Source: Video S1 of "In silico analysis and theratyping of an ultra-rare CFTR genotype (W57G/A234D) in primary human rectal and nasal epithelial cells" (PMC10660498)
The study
The authors grow rectal and nasal epithelial cells from one person with cystic fibrosis carrying the CFTR variants W57G and A234D, and test CFTR channel function and responses to CFTR modulator drugs, partly by measuring organoid swelling.

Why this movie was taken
It is part of checking whether the 3D nasal organoids are differentiated before they are used in swelling assays. Nasal brushing cells were expanded as conditionally reprogrammed cells, embedded in Matrigel, and after 7 days switched to a differentiation medium for 21 days. One panel, greyscale transmitted light, no fluorescent marker; one organoid fills the centre, with out-of-focus material around it. The paper does not state the genotype or any drug for this recording (probably W57G/A234D), nor the frame rate, duration or scale; no clock or scale bar is visible in the two frames supplied.

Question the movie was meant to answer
What, if anything, moves in a living nasal organoid, where, and how, and does it fit a differentiated airway epithelium?

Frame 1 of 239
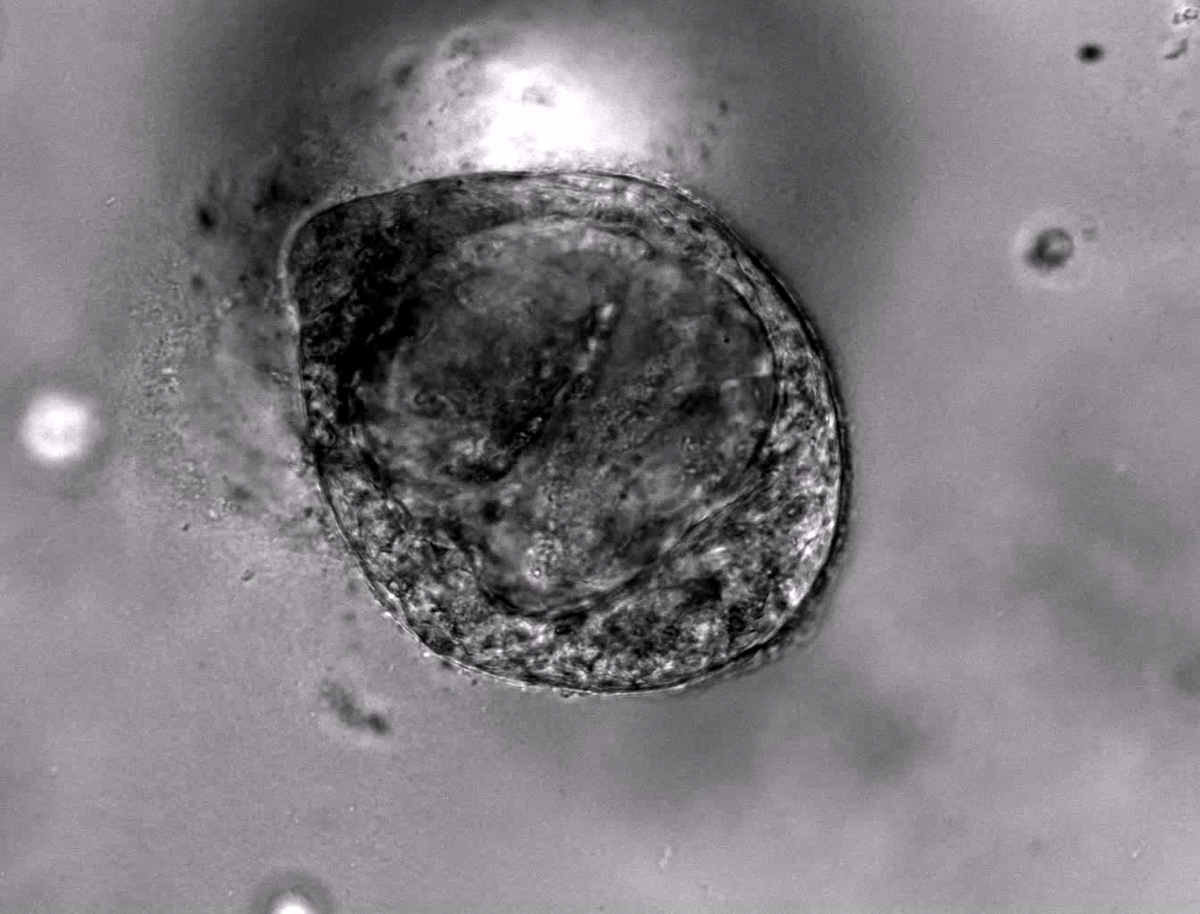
Nasal epithelial cells have built a closed sphere in Matrigel: a granular cellular wall encloses a lumen. The outer edge is mostly smooth, apart from a narrow fuzzy band along the thick flank, which suggests that basal surfaces face the gel and apical surfaces face inward, the usual orientation of nasal organoids in Matrigel (PMC7349680, PMC10762242). In differentiated airway epithelium, basal cells renew the tissue, secretory cells release mucins, and multiciliated cells carry motile cilia, whose dynein motors use ATP to bend the axoneme and drive fluid and mucus. CFTR normally passes chloride and bicarbonate across the apical membrane, and water follows, which hydrates mucus and, in a sealed organoid, can expand the lumen. W57G/A234D, probably the genotype here, would be expected to limit that secretion, but it need not prevent ciliogenesis.

The wall is continuous but uneven, thin along one flank and thick on the opposite side, either because cells are taller or stacked there or because the optical section cuts the wall obliquely. The lumen is open yet cloudy, holding granules and an elongated streak that could be mucus with shed cells, or a fold of the wall above or below focus. Unlabelled contrast cannot identify cell types, and one still cannot show beating. The test is whether the inner border flickers and luminal particles are carried along, as active cilia would cause.

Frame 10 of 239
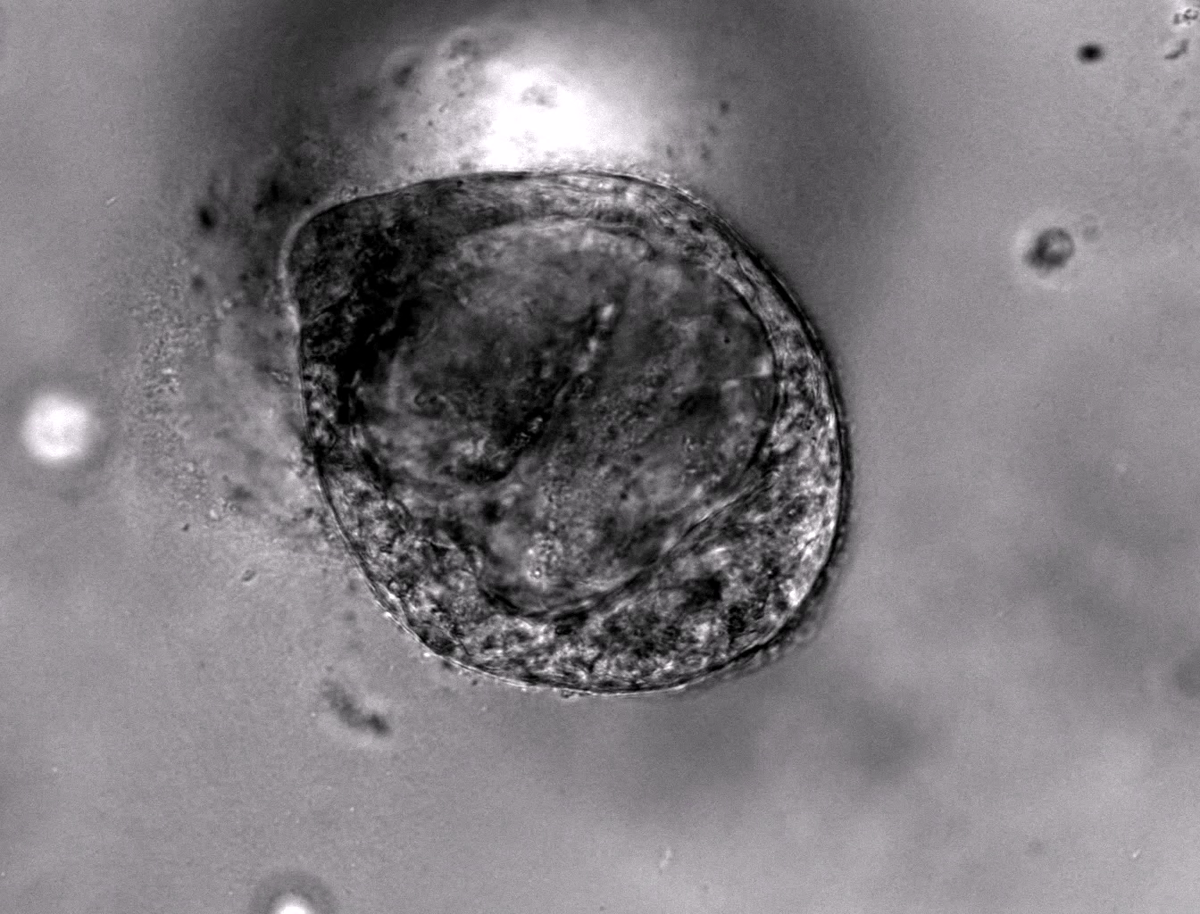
The luminal border is already moving: two small spots brighten and darken every two to three frames, one where the thin flank passes into the thick one, just beyond a short pale mark, and one farther along the thick flank's inner border. The change there is several times that elsewhere in the wall or in the gel. A fast, local, repeating movement at the presumed apical surface is best explained by beating cilia on multiciliated cells, although single cilia are not resolved. A third, weaker spot lies at the far end of that border, past the granule cluster.

The rest of the organoid holds its shape. Outer edge, wall and lumen outline stay in place apart from a tiny shake shared by particles in the gel, so the cells show no measurable swelling or rearrangement. Without a frame rate this says little about CFTR, because fluid secretion typically expands organoids over minutes to hours.

The elongated streak and the granule cluster also stay put, so the strokes are not sweeping them around the lumen. They are therefore probably wall folds, cells outside the midplane or anchored, viscous mucus.

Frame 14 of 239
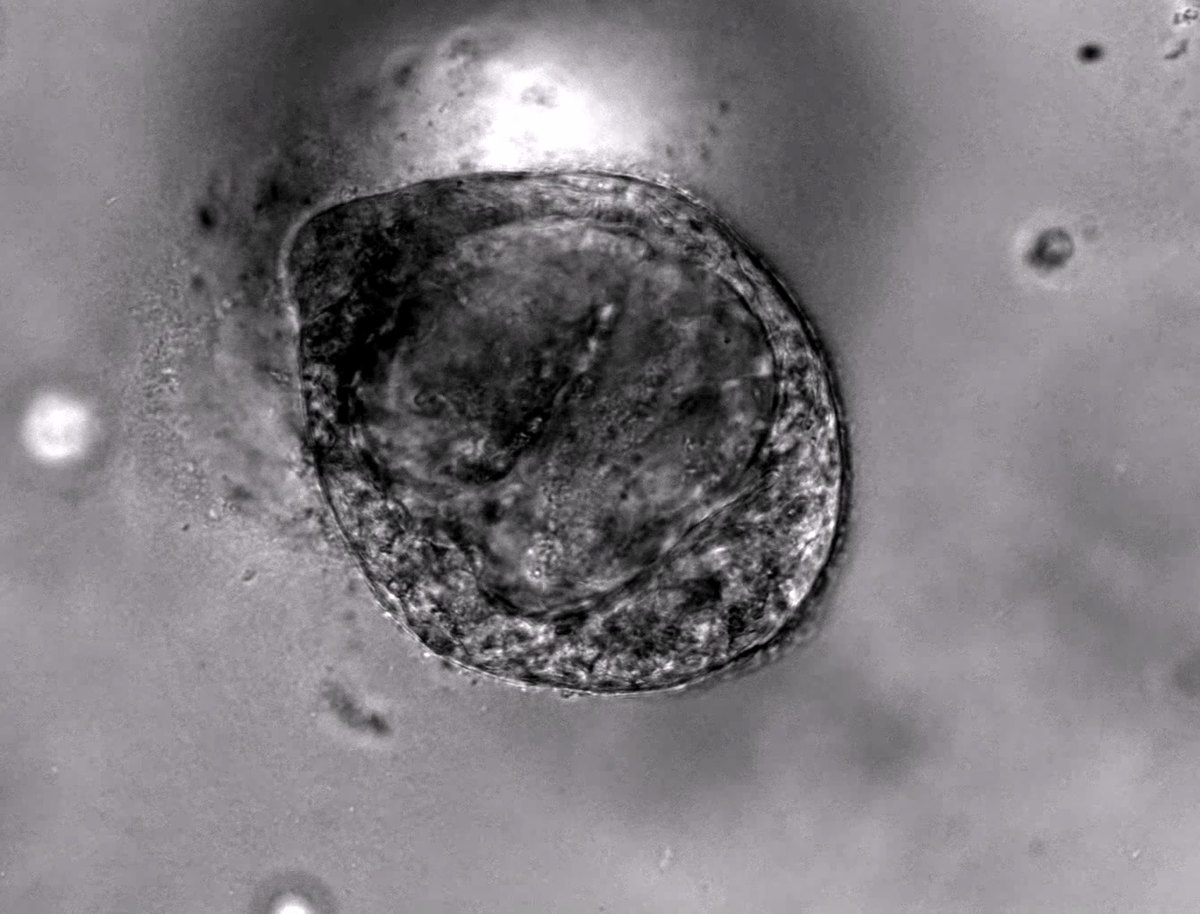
The cilia probably keep beating at the same two places on the luminal border. One picture is repeated over the first three frames, so their apparent pause is not a ciliary arrest; when new pictures arrive, both spots change strongly again while the surrounding wall hardly does. Fine grain also varies over the cell-free gel, where no cilia could act, but that variation is weak and diffuse, unlike the two discrete spots.

The epithelial wall, lumen outline, elongated streak and granule cluster keep their positions, so there is still no sign of luminal transport or a change in volume. Beating without transport would arise if few cells in this plane were ciliated, or if the mucus were too viscous to move, as is known in cystic fibrosis airways when poor CFTR-dependent secretion leaves mucus dehydrated. The frames cannot separate these.

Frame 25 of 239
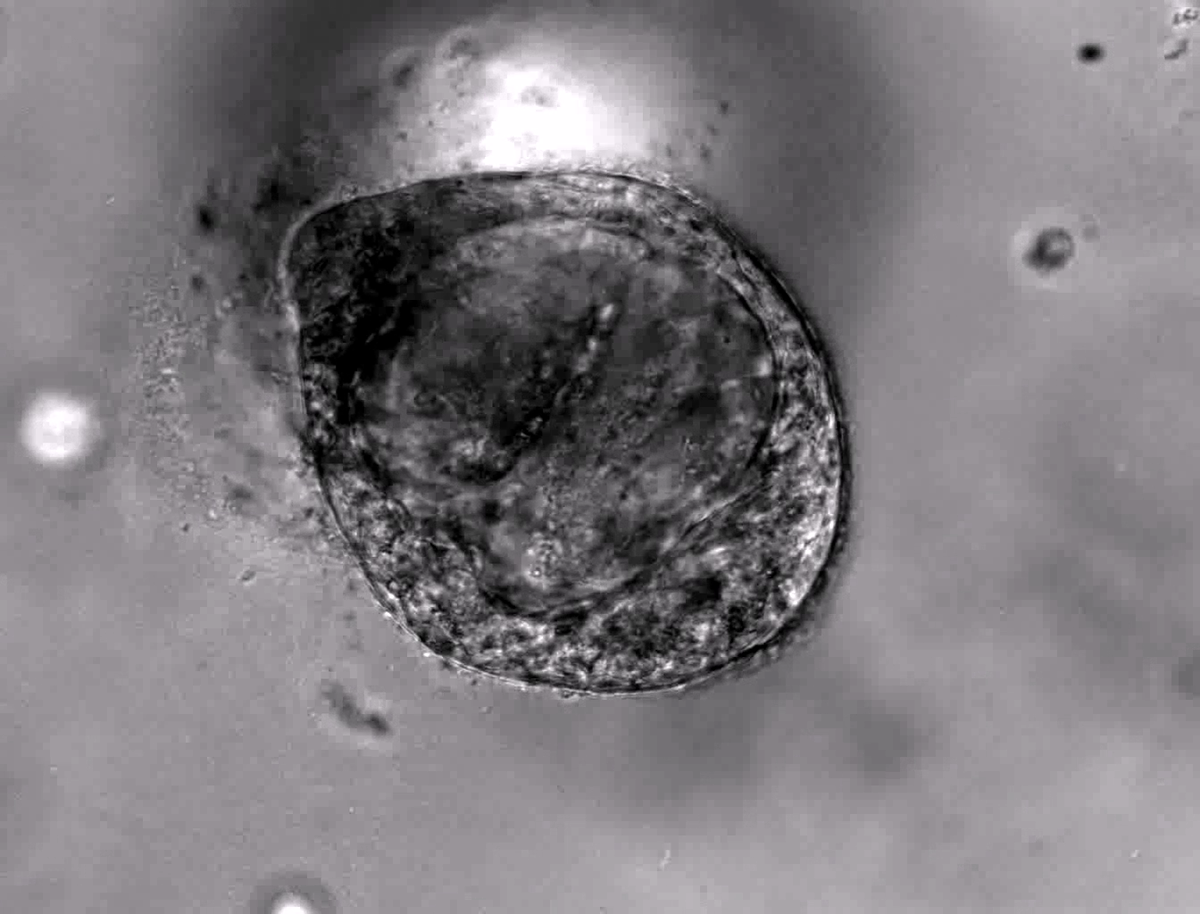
The two spots on the luminal border go on flickering every two to three frames, except where the recording repeats a picture, so the ciliary beat appears sustained and not a passing twitch. Pale blocky patches over the lumen are also present in the cell-free gel and come from video compression, but the two spots keep their place and rhythm through them.

The wall, the elongated streak and the luminal granules keep their positions, so nothing indicates bulk luminal flow, rotation or a volume change.

Along the lower, thick flank, the fuzzy, slightly scalloped outer band shows no stroke. It is probably the curved wall or adherent matrix just out of focus, or cell protrusions. Outward-facing cilia are less likely, because the movement lies on the opposite, luminal side of the wall, which supports inward apical polarity.

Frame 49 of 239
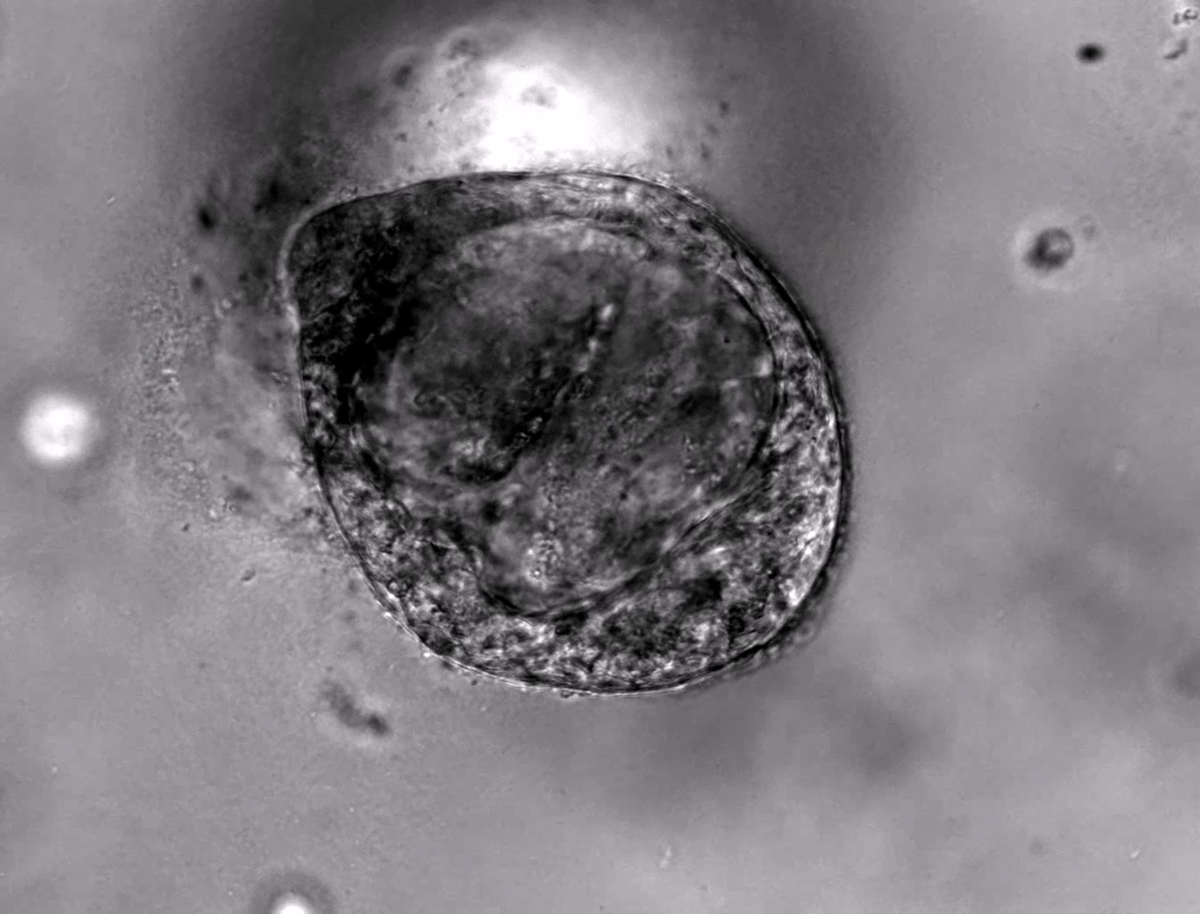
The cilia at the luminal border probably keep up a regular beat: between repeated pictures, each of the two strongest spots brightens and darkens about every two and a half frames. Within the thick-flank spot, one side brightens as the adjacent side darkens, as expected of a structure swinging to and fro and not of a lamp or camera fluctuation.

The wall and lumen keep their outlines, and the streak, the granule cluster and isolated fine granules over the lumen hold their places. Sustained ciliary flow would add up to a visible displacement of free particles, so these granules are probably not suspended in freely moving fluid. They may lie inside epithelial cells above or below the lumen's midplane, or be held in a mucin gel; unlabelled contrast cannot separate these. The organoid therefore shows ciliary-type movement, which fits a differentiated airway epithelium, without visible mucociliary transport.

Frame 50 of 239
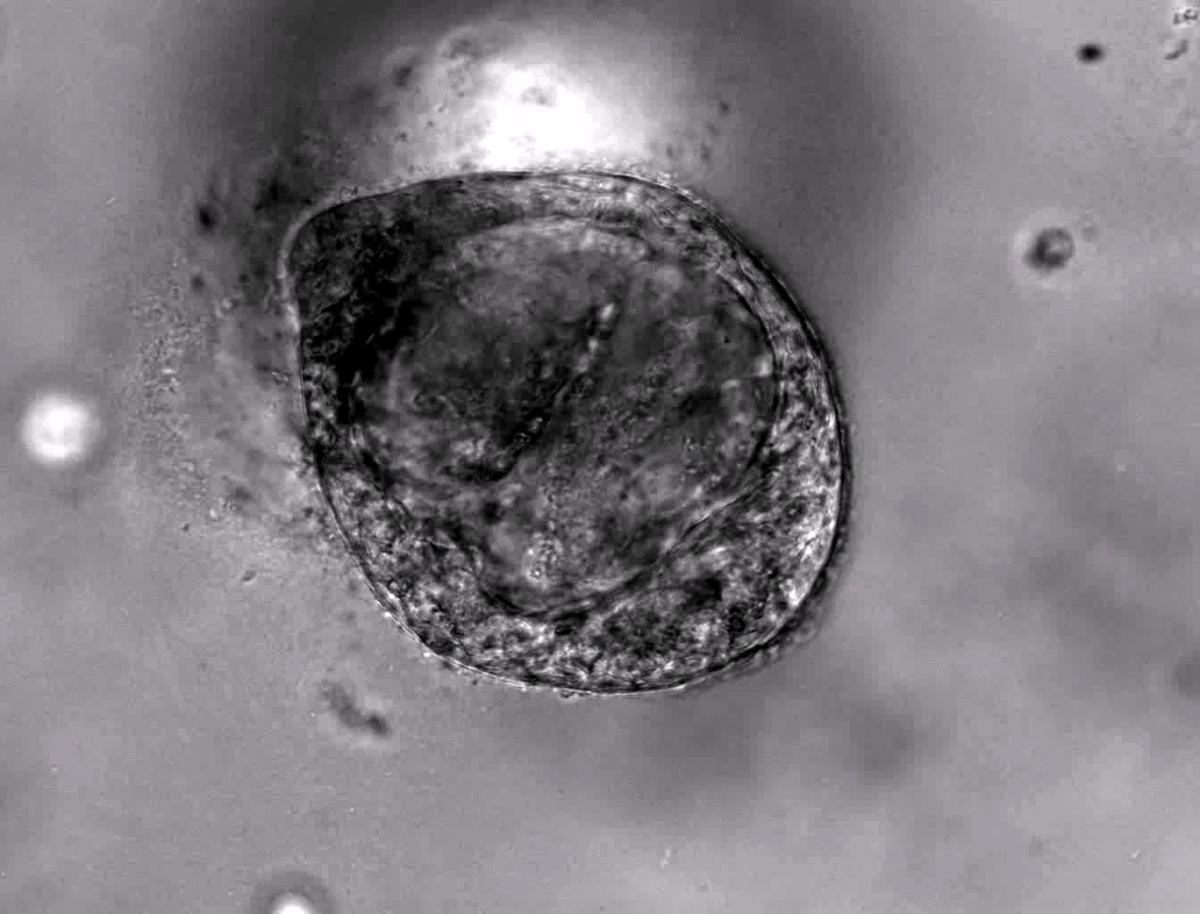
The luminal border still moves between these two consecutive frames: both strong spots change brightness, by less than in many other steps but by more than almost anywhere else in the organoid. A beat of about two and a half frames makes the size of any single step depend on where in the stroke it falls, so a smaller change does not mean that cilia have slowed.

Along the thin flank, the wall keeps its outer edge, its inner border and its individual granules in place, and the luminal streak and granule cluster also stay where they were. Fine grain in the cell-free gel gives way to blocks, which is compression and not cellular activity.

One frame step shows a change but not a rhythm, and it is too brief to bear on CFTR-driven swelling.

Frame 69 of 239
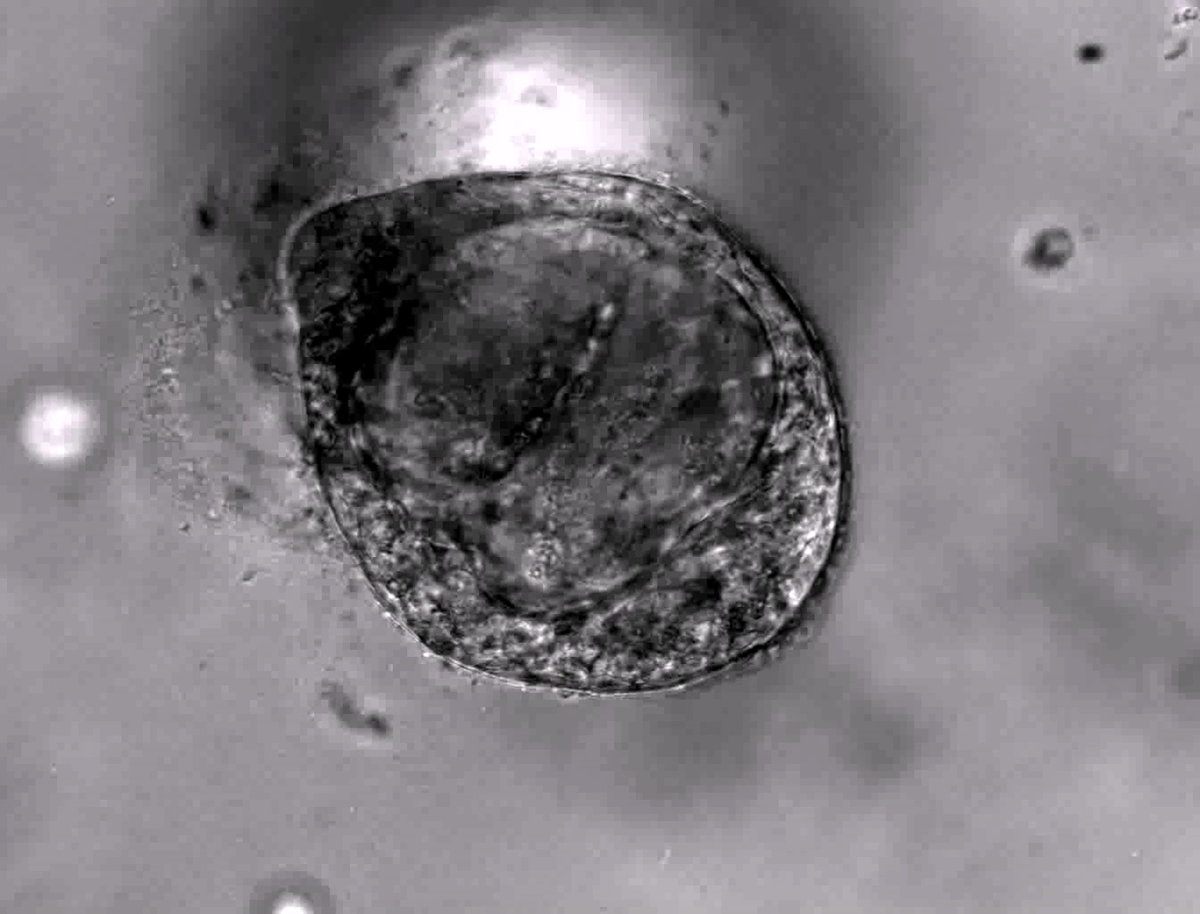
The luminal border keeps flickering at the same places while the recording loses fine grain, so the probable ciliary beat persists through this smoothing. The lost grain comes off in square patches that also spread over the gel and the bright area outside the organoid, so it is compression and not a slowing of cilia or a clearing of mucus. The spot at the far end of the thick flank's inner border also moves clearly here, which suggests that ciliated cells are spread along this border and not confined to one corner.

The epithelial wall, the streak and the granule cluster keep their positions, with no sign of luminal flow, contraction or swelling. The short pale mark on the thin flank's inner border shows no swing or return; it lies next to a beating spot but is not itself a ciliary tuft. The fixed streak still fits a wall fold or anchored mucus.

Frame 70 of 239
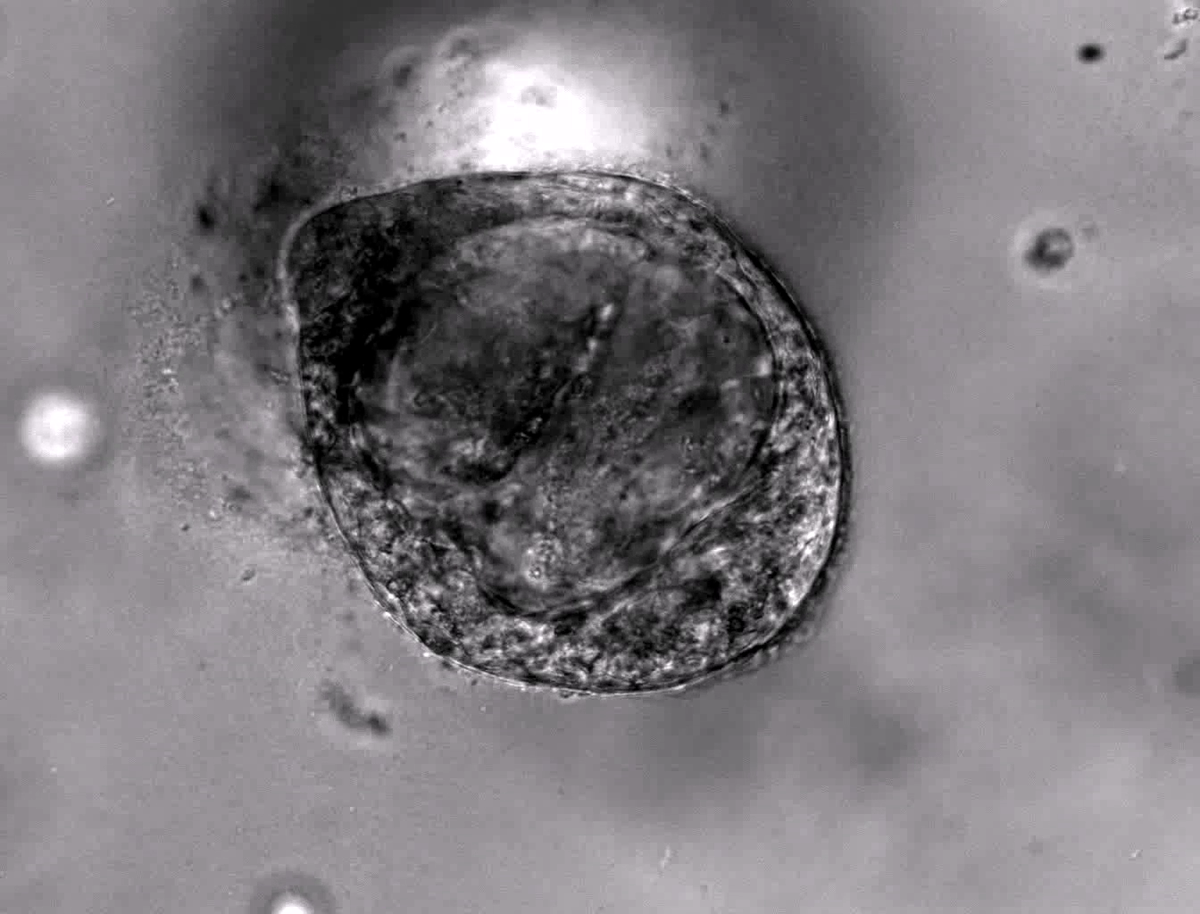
The luminal border changes between these two consecutive frames at both strong spots, well beyond the general change as fine detail returns to the wall, lumen and gel. The refresh explains the sharpening everywhere; it does not explain why the largest differences sit where the border has been flickering, which is where cilia are probably beating.

The sharper view shows that the luminal granules were still where they had been before the smoothing. This again argues against free suspension in flowing fluid and fits contents held in viscous mucus, or cells lying above or below the lumen's midplane.

Much of the thick flank's inner border reads as a thin continuous line, probably the cells' luminal surface. Single cilia cannot be resolved on it, so their activity shows only as local movement. The scalloped band outside that flank is also clearer, but shows no stroke.

